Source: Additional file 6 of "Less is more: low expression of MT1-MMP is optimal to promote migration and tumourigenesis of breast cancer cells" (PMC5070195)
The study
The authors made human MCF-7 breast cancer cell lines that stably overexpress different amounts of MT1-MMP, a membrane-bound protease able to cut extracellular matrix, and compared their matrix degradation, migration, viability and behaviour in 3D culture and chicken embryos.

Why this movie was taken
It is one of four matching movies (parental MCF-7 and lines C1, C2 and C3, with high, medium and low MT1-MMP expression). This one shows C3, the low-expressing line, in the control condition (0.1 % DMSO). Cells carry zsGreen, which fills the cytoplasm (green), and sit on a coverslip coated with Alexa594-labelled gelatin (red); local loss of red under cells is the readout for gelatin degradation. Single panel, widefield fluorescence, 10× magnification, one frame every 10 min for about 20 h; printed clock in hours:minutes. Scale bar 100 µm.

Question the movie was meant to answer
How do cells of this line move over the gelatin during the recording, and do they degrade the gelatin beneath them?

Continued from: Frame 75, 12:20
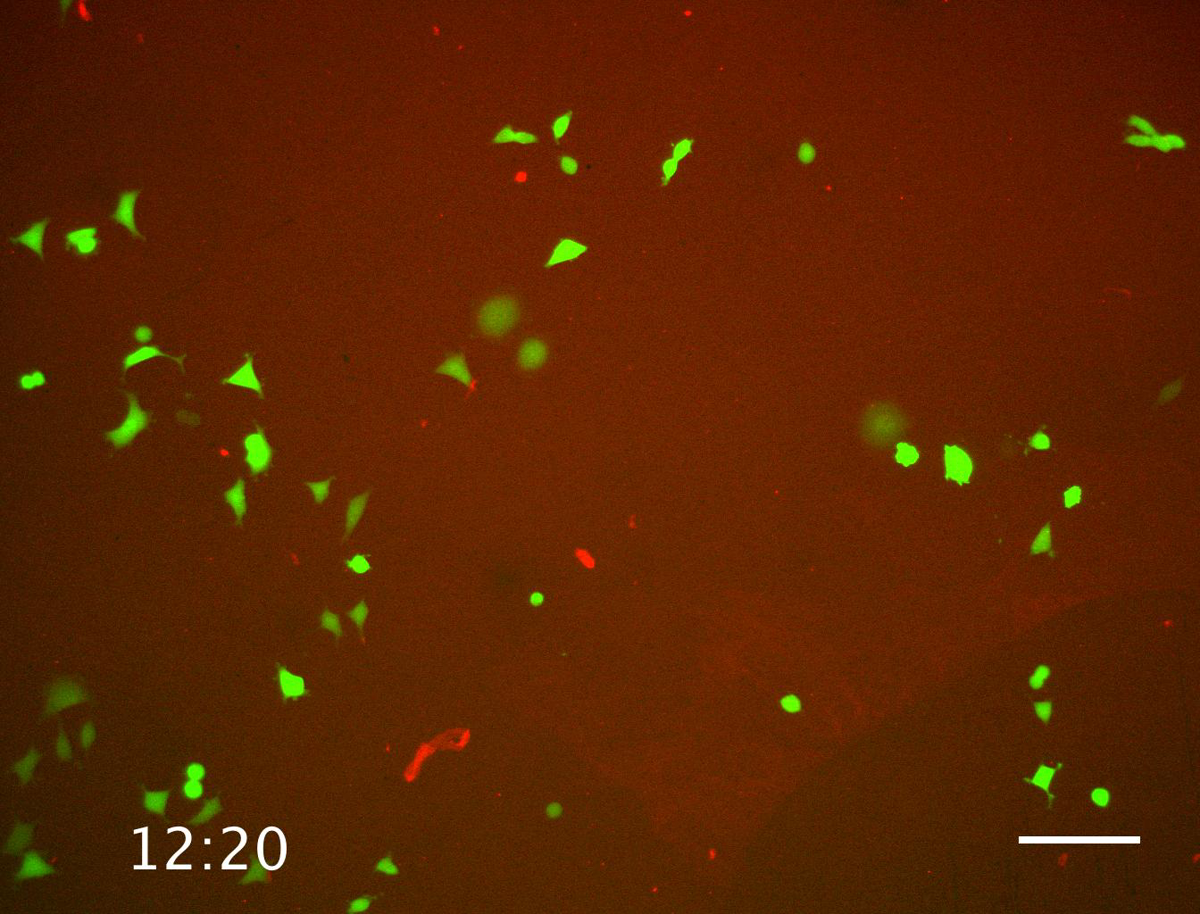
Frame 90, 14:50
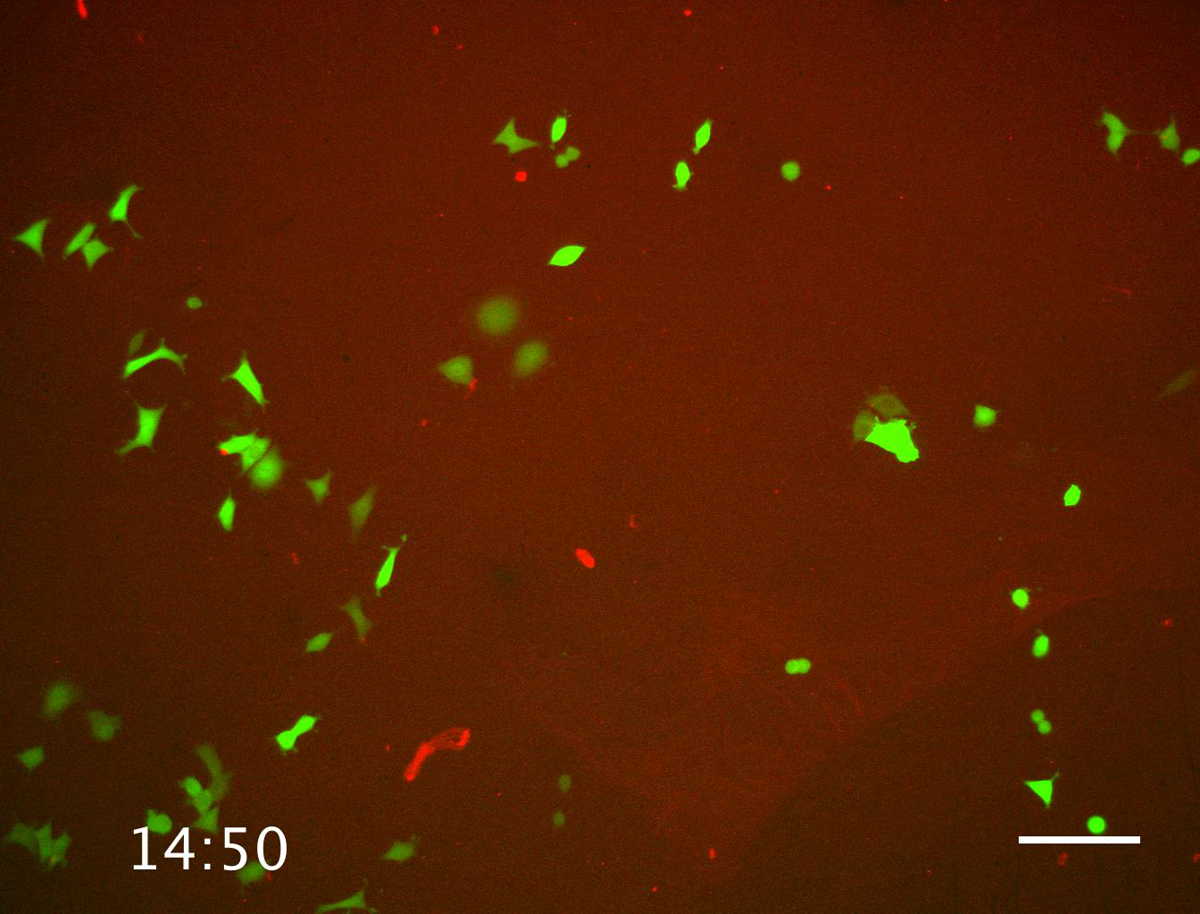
The C3 population is still dividing while it crawls, and several groups now hold together. The lower-left group is the busiest: two overlapping spheres became three at 12:30, and two further spheres split at 13:10 and 13:50, most of the products flattening into touching patches. The lone round cell right of centre became two small spheres by 14:00, and round cells near the top and in the right-hand column became doublets by 14:40, as expected after cytokinesis.

Daughters behave differently after division. The top pair briefly compacted, then parted by 14:40, while a dim pair at the lower edge, formed at 13:00, separated to about 30 µm. In the upper right, four cells formed a chain by 13:00, then its halves drew apart along a thin strand, perhaps an uncut intercellular bridge or a membrane tether. At the former cluster three cells lie side by side with sharp borders from 13:50. E-cadherin adhesion between siblings is plausible.

The blurred sphere at the right, probably sitting above the gelatin, came into focus by 13:10 and was replaced by two dim bodies by 13:40; settling plus division is likely. These flattened beside the large cell, which met its small compact neighbour by 13:10 and still forms one mass with it at 14:50, though cytoplasmic zsGreen cannot exclude overlap or fusion.

The gelatin remains intact where cells left, with no visible digestion.

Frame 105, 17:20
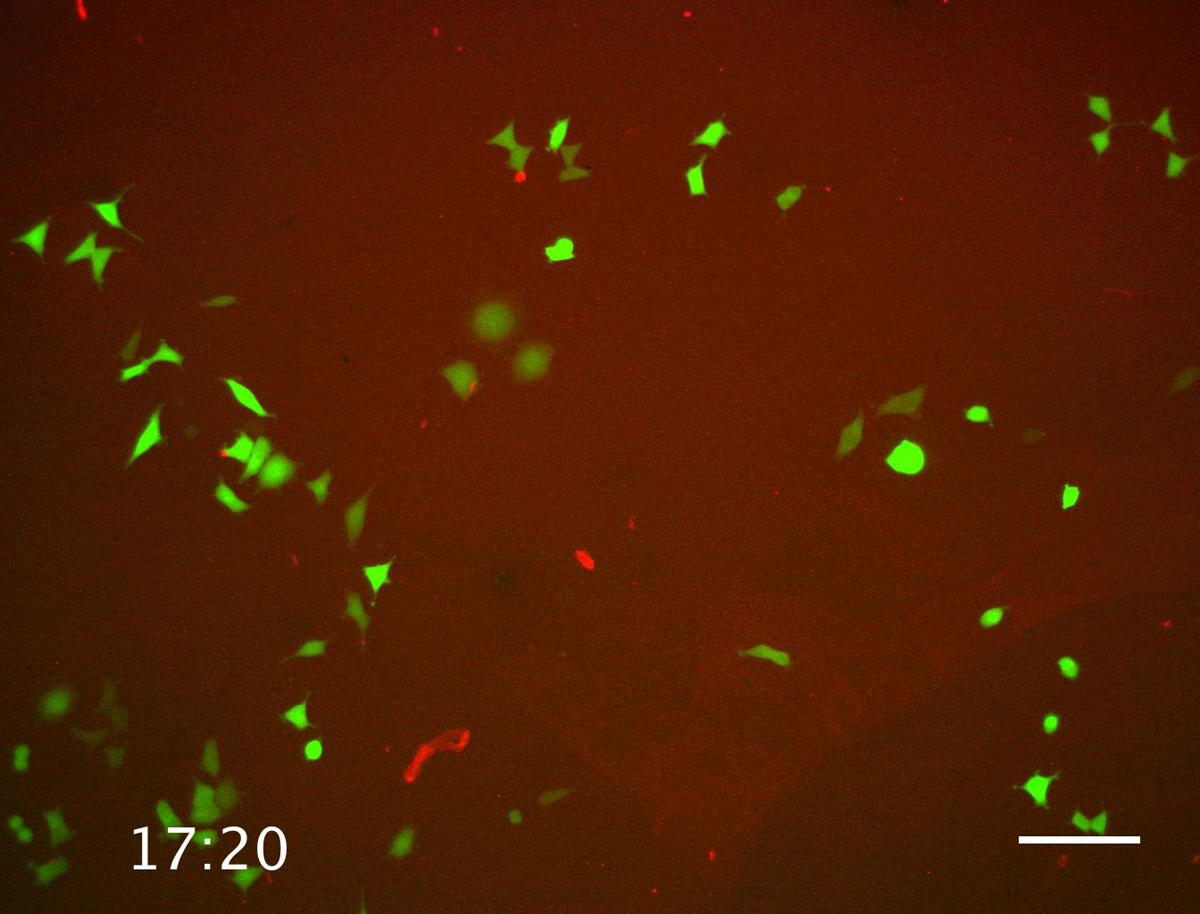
Contacts in this C3 population range from brief to many hours, while division continues. By 15:40 the large cell at the right had separated from its two dim neighbours, which then became spindles. Yet the three cells at the former cluster stayed side by side throughout, and the upper-right four remain linked by a strand up to about 45 µm long. The lasting groups are probably sibling families, so incomplete separation after division may contribute as well as cadherins.

The large cell rounded to about 28 µm by 16:20. At 16:50 it was briefly a dumbbell with lobes of about 20 and 18 µm, then one round body again by 17:00. The neighbour it had covered was about 18 µm wide, so partial re-emergence of that cell fits; so would a cytokinesis that regressed.

The bright spindle near the upper centre rounded by 15:00 and was a doublet at 15:40, its probable daughters staying together. The sphere at the lower right split at 15:30 and re-spread into two touching triangles, and two round cells at the far lower left became doublets at 17:10. The round cell near the top became two bodies by 16:30, then one elongated shape, probably overlapping daughters.

Vacated sites still show no gelatin holes, and the dark spot near the centre is unchanged although cell-free, so I see no detectable digestion.

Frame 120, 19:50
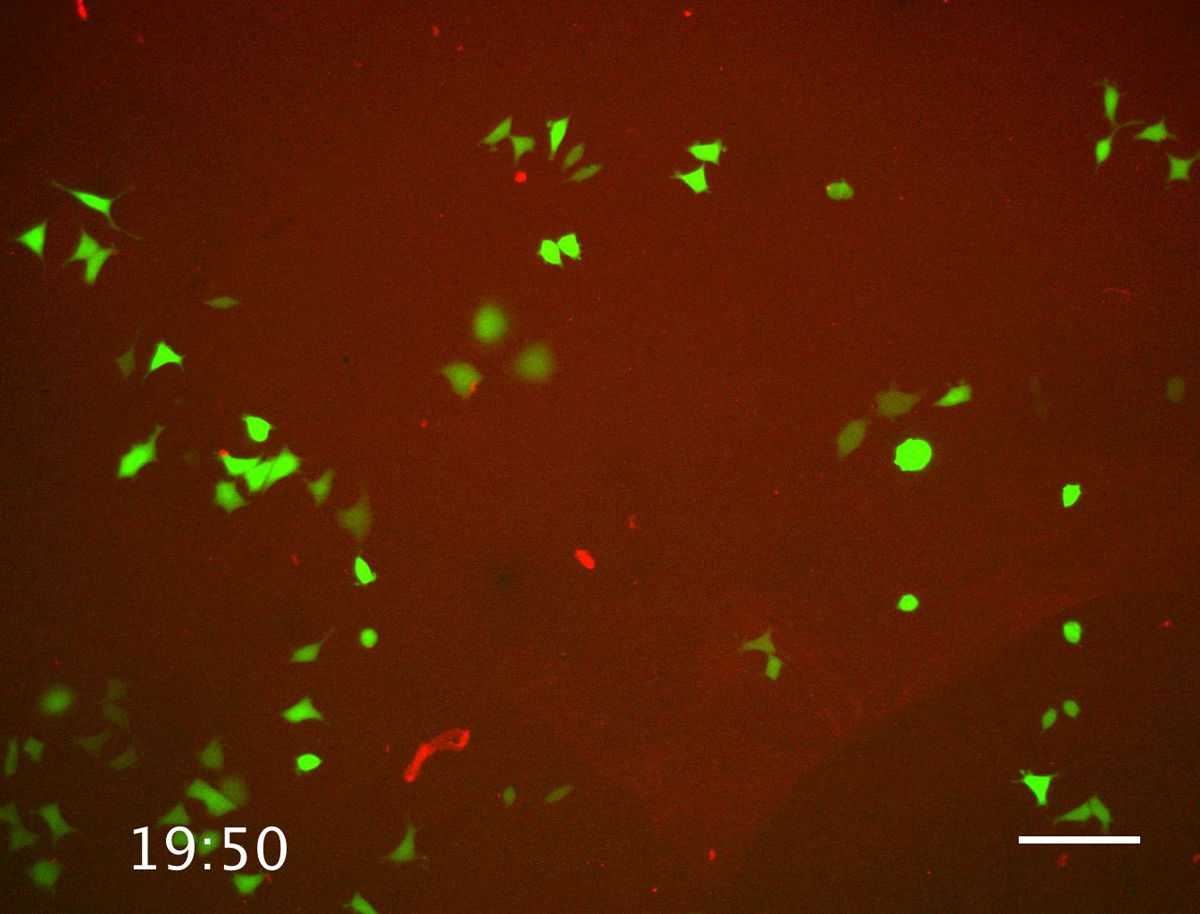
The C3 cells keep crawling and dividing to the end of the recording, still without detectable matrix loss. In the left-hand group, a long spindle rounded by 17:50, stayed spherical to 18:40 and was a doublet at 18:50, as expected of mitosis; by 19:10 the two bodies overlapped. In the right-hand column, the pair formed at 14:30 had compacted into almost one outline; its two bodies became distinct again by 19:00 and had parted by 19:50, so this is late separation rather than a new division. The top doublet of 16:30 instead stretched as a single spindle at 17:50, balled up at 18:00 and stays one outline. Its daughters may overlap, or its furrow may have regressed; in fibroblasts, integrin adhesion is normally required for the final cut (PMC6702736). A dim spindle below the former cluster drew into a brighter ball by 18:40 and stayed single, its zsGreen probably brighter because the cell thickened.

One right-hand cell alternated between round and elongated while moving about 70 µm, suggesting stepwise crawling. The large cell is still compact more than three hours after rounding, with brief corners, so ordinary mitosis is unlikely; weak adhesion, fusion or failed division remain possible.

Vacated gelatin is intact after nearly 20 h, whereas the high- and medium-expressing lines leave obvious holes in the matching movies. Low MT1-MMP thus produces no degradation resolvable at 10×, though small puncta could be missed.

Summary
C3 cells move by cycling between adhesion, protrusion and contraction. Actin-driven protrusions probably extend the cell on integrin contacts, then actomyosin pulls in the rear. The starting cluster opened within 20–50 minutes and had dispersed by 02:30. Crawling cells covered tens of micrometres over hours, while faster round cells (about 170 µm in 40 minutes) were probably carried by medium flow.

Many cells rounded and re-spread undivided. Others divided throughout, with doublets from 03:00 to 18:50, usually followed by re-spreading. By rough count, visible cells rose from the high 40s to about 70; division contributed, though cells also crossed the field edges. Many contacts were brief, but probable sibling groups stayed together for hours: an upper-right pair joined from 00:20 became a linked group of four, and three cells lay side by side at the former cluster from 13:50.

MT1-MMP can cut gelatin at the cell surface, yet no holes or tracks appeared. Overall gelatin signal fell by nearly half between about 04:20 and 05:10 and then held, including away from cells, which suggests illumination or exposure rather than digestion or gradual bleaching.

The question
C3 cells crawl individually, in short steps with frequent changes of shape, and show no visible degradation of the gelatin beneath them. The movement part is clear: 00:00, 04:30 and 09:50 show dispersal and elongation. For degradation, ground that cells crossed and left keeps its signal: under 0.1% of it darkened by more than a fifth, against about 11% in C1, 8% in C2 and none in parental cells in the matching movies. Holes of the size those lines make are therefore absent. Small puncta could be missed at 10×, and bright zsGreen might hide slight loss beneath cells that stay put. A diffuse dark spot near the centre deepens over the first hours without a cell and cannot be assigned to one. By rough automatic tracking, median net movement over 3 h was about 12 µm for C3, 10 µm for parental, 7 µm for C2 and 4 µm for C1. Low MT1-MMP therefore brings no clear change in motility, although this compares single fields.

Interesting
The cluster scatters early, suggesting weak E-cadherin junctions or a response to sparse plating. Parental clusters scatter over a similar time, so MT1-MMP is not required; the cause is unknown. E-cadherin and β-catenin staining at several densities would test it.

Sibling cells separate at very different speeds. The upper-right four stay linked by a strand up to about 45 µm long, and two doublets (12:00 in the right-hand column, 16:30 near the top) returned to one outline and were still so at 19:50. Late abscission, a regressed furrow or simple overlap could explain these; confidence in the outlines is high, in the cause low. Nuclear, membrane and midbody labels would separate them.

The large right-hand cell contacted a compact neighbour by 13:10, rounded to about 28 µm by 16:20 and stayed compact to 19:50. A dumbbell of two near-equal lobes appeared only at 16:50. The two cells' summed volume is roughly right for this body, so overlap, fusion and failed division all remain possible; two-colour mixing and confocal imaging would decide.

Some cells barely move: a small faceted cell at the right and two blurred, rounded cells near the centre hold their positions from 09:50 to 19:50. The central two are probably the daughters of the 03:00 division, so inherited adhesion or MT1-MMP differences could matter. Single-cell tracking followed by paxillin, MT1-MMP and viability staining would test this.

